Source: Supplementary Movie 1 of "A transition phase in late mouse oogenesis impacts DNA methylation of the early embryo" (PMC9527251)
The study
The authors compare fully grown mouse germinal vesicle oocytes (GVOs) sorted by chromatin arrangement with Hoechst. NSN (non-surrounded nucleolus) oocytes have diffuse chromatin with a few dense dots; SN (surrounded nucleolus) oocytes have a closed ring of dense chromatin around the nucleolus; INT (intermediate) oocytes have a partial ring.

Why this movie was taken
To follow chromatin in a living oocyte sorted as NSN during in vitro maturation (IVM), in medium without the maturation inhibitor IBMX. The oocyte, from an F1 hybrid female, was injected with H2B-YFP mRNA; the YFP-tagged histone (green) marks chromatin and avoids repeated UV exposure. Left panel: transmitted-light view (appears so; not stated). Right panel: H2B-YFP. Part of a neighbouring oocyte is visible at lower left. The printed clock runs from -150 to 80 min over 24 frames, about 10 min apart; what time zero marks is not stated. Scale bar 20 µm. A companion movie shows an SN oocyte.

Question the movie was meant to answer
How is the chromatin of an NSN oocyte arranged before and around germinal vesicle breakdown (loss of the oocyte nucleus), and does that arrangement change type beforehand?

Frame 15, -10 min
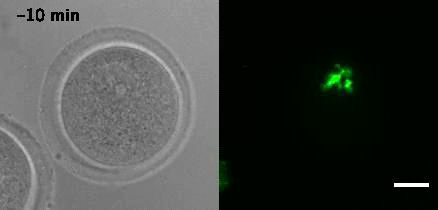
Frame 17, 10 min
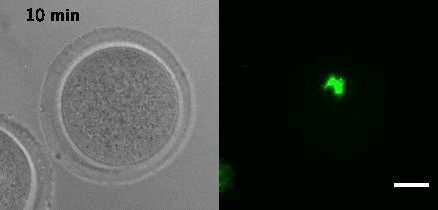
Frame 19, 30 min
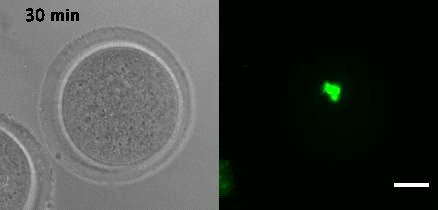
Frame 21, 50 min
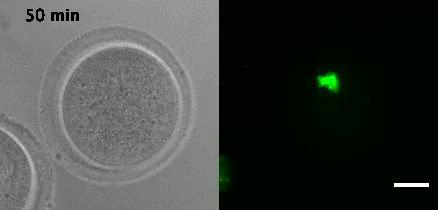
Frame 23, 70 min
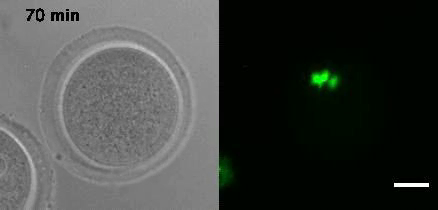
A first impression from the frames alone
One chromosome subgroup may stay distinct from first condensation to the late separation. Seen: at -10 min the condensing H2B-YFP already includes a separate clump on one flank. At 0 min a partly joined clump lies on the inner part of that side. From 10 to 60 min a limb persists on the same side (a hook, wedge or notch), dimming by 60 min, and at 70-80 min a smaller clump lies apart there. The notes trace the late clump only to the hook at 60 min. Inference: the late clump may be the same set of bivalents, never fully mixed into the main mass. Chromosome gathering would then be incomplete from the start, possibly keeping the neighbourhoods of the dispersed NSN nucleus, rather than finishing and later loosening. Rotation or regrouping could mimic this continuity at 10-minute sampling.

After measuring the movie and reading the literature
One chromosome clump may stay apart through condensation
In one maturing mouse egg, a chromosome clump standing apart as the nucleus breaks down is followed by a bulge and later a parting clump on the same side, but the images cannot show that these are the same chromosomes, and the one companion egg of the other type also keeps a side group.

The test that would settle this, marking the early clump and following it in three dimensions, cannot be run on these images. What can be checked is shape, in one NSN oocyte and one SN oocyte.

When the NSN nucleus breaks down, its chromatin does not collapse as one body. At -10 min a clump on the right flank holds about 24% of the H2B-YFP signal and is cut off by a deep gap. At 0 min it lies lower and inward, bridged to the rest. From 10 to 60 min there is a single bright mass with a limb on the lower right, weakest at 30-50 min and dimming from 40 min. By 70-80 min a clump of 26-27% is parting on that side, though still joined at low threshold. The first reader's description stands.

Whether it is the same chromatin stays open. Registering each frame to the next carries the early clump to within about 1.7 µm of the late one, and five settings agree forward and backward. Several results weaken this. About a fifth of arbitrary turns would give the same landing. Only 52-72% of the late clump's pixels map back to the early one. Scrambling the bright core of one frame leaves its correlation with the original at 0.998, so mixing inside the mass would go unnoticed. One less likely turn would put the clump on the other side. I give continuity about 50%, and complete gathering followed by ordinary loosening about 35%.

The SN oocyte shows side pieces outside the nucleolar ring before breakdown, and a side group beside the main ball to 90 min. Its side pieces map nearer to that group than to the ball, but only one lands close, and the group's share of signal grows. It is one oocyte, yet it speaks against a property special to the dispersed NSN nucleus.

The paper uses these movies only to show that NSN oocytes break down without becoming SN. Figure 4c shows the early clump without comment and stops at breakdown. It appears to exchange the -10 min and GVBD fluorescence panels of the NSN oocyte, as do the copies in the peer review file. Frame similarity favours the movie's order.

The nearest paper, PMC4016838, reports that NSN oocytes keep their chromocentre arrangement across breakdown and that SN oocytes resolve into separate clusters. Partial survival of nuclear arrangement is thus a known kind of result. What is left as new is one possible subgroup passing through the compact stage, with its cause and mechanism untested.

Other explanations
1. Gathering finishes, then individualisation or early spindle forces part a lobe, about 35%. Seen for: one component at 10-60 min; area at threshold falls to 360 px at 30 min and returns to 483 px at 70 min. Against: the lobe appears where registration predicts, though that has a 19% chance rate. Spindle forces are untested: no spindle label.
2. Projection, focus or turning of one irregular mass, about 12%. For: one view; limb dims from 40 min. Against: the 80 min valley is deep (78 v about 205), and total signal rises rather than falls late.
3. Display or compression artefact, under 3%. Against: the gap spans several pixels and the clump appears in Fig. 4c.
4. Frame-order error, low. Fig. 4c exchanges the two H2B panels, but movie order fits better with shift only: f14-15 r 0.907 v f14-16 0.742; f16-17 0.954 v f15-17 0.764.

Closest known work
Nearest: PMC4016838 (opened in passages). Same: NSN and SN mouse oocytes in time-lapse; NSN chromatin keeps 4-5 chromocentres in place across GVBD to about 140 min of culture; SN chromatin condenses, then 4-5 separate clusters emerge. Differs: no subgroup is followed through a compact mass, and post-GVBD condensation is reported only in SN, whereas this NSN oocyte compacts strongly. Left as new: a possible single subgroup traced through the compact stage, unproven, in 1 NSN oocyte.
PMC10014578 (opened in passages): clustering after NEBD in human and pig oocytes, with unclustered chromosomes carried in later; states that mouse oocytes form no such cluster. Differs: species, and late capture rather than late parting.
PMC11503394 (opened in passages): review; mouse karyosphere stays recognisable for some time after GVBD, which fits the SN movie.
PMC6080919, PMC4501430: not opened, abstracts only; chromosome capture in starfish, MTOC fragmentation in mouse.

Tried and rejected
Watershed cannot split the mass at 20-60 min, so no subgroup is measurable there. NSN-specific carry-over was dropped because the 1 SN oocyte also keeps a side group. The figure's frame order was tested and disfavoured. Shuffling the core of f19 showed that registration cannot test mixing. I traced the f14 right-hand patch forward as a possible source: it lands at (85.7, 331.8), near the late clump, but frame 14 is diffuse and this is not counted. My first draft set the 40-60° direct matches of f16-17 against the chain; they agree with it once its early turn is included. Nine literature searches gave no exact match.

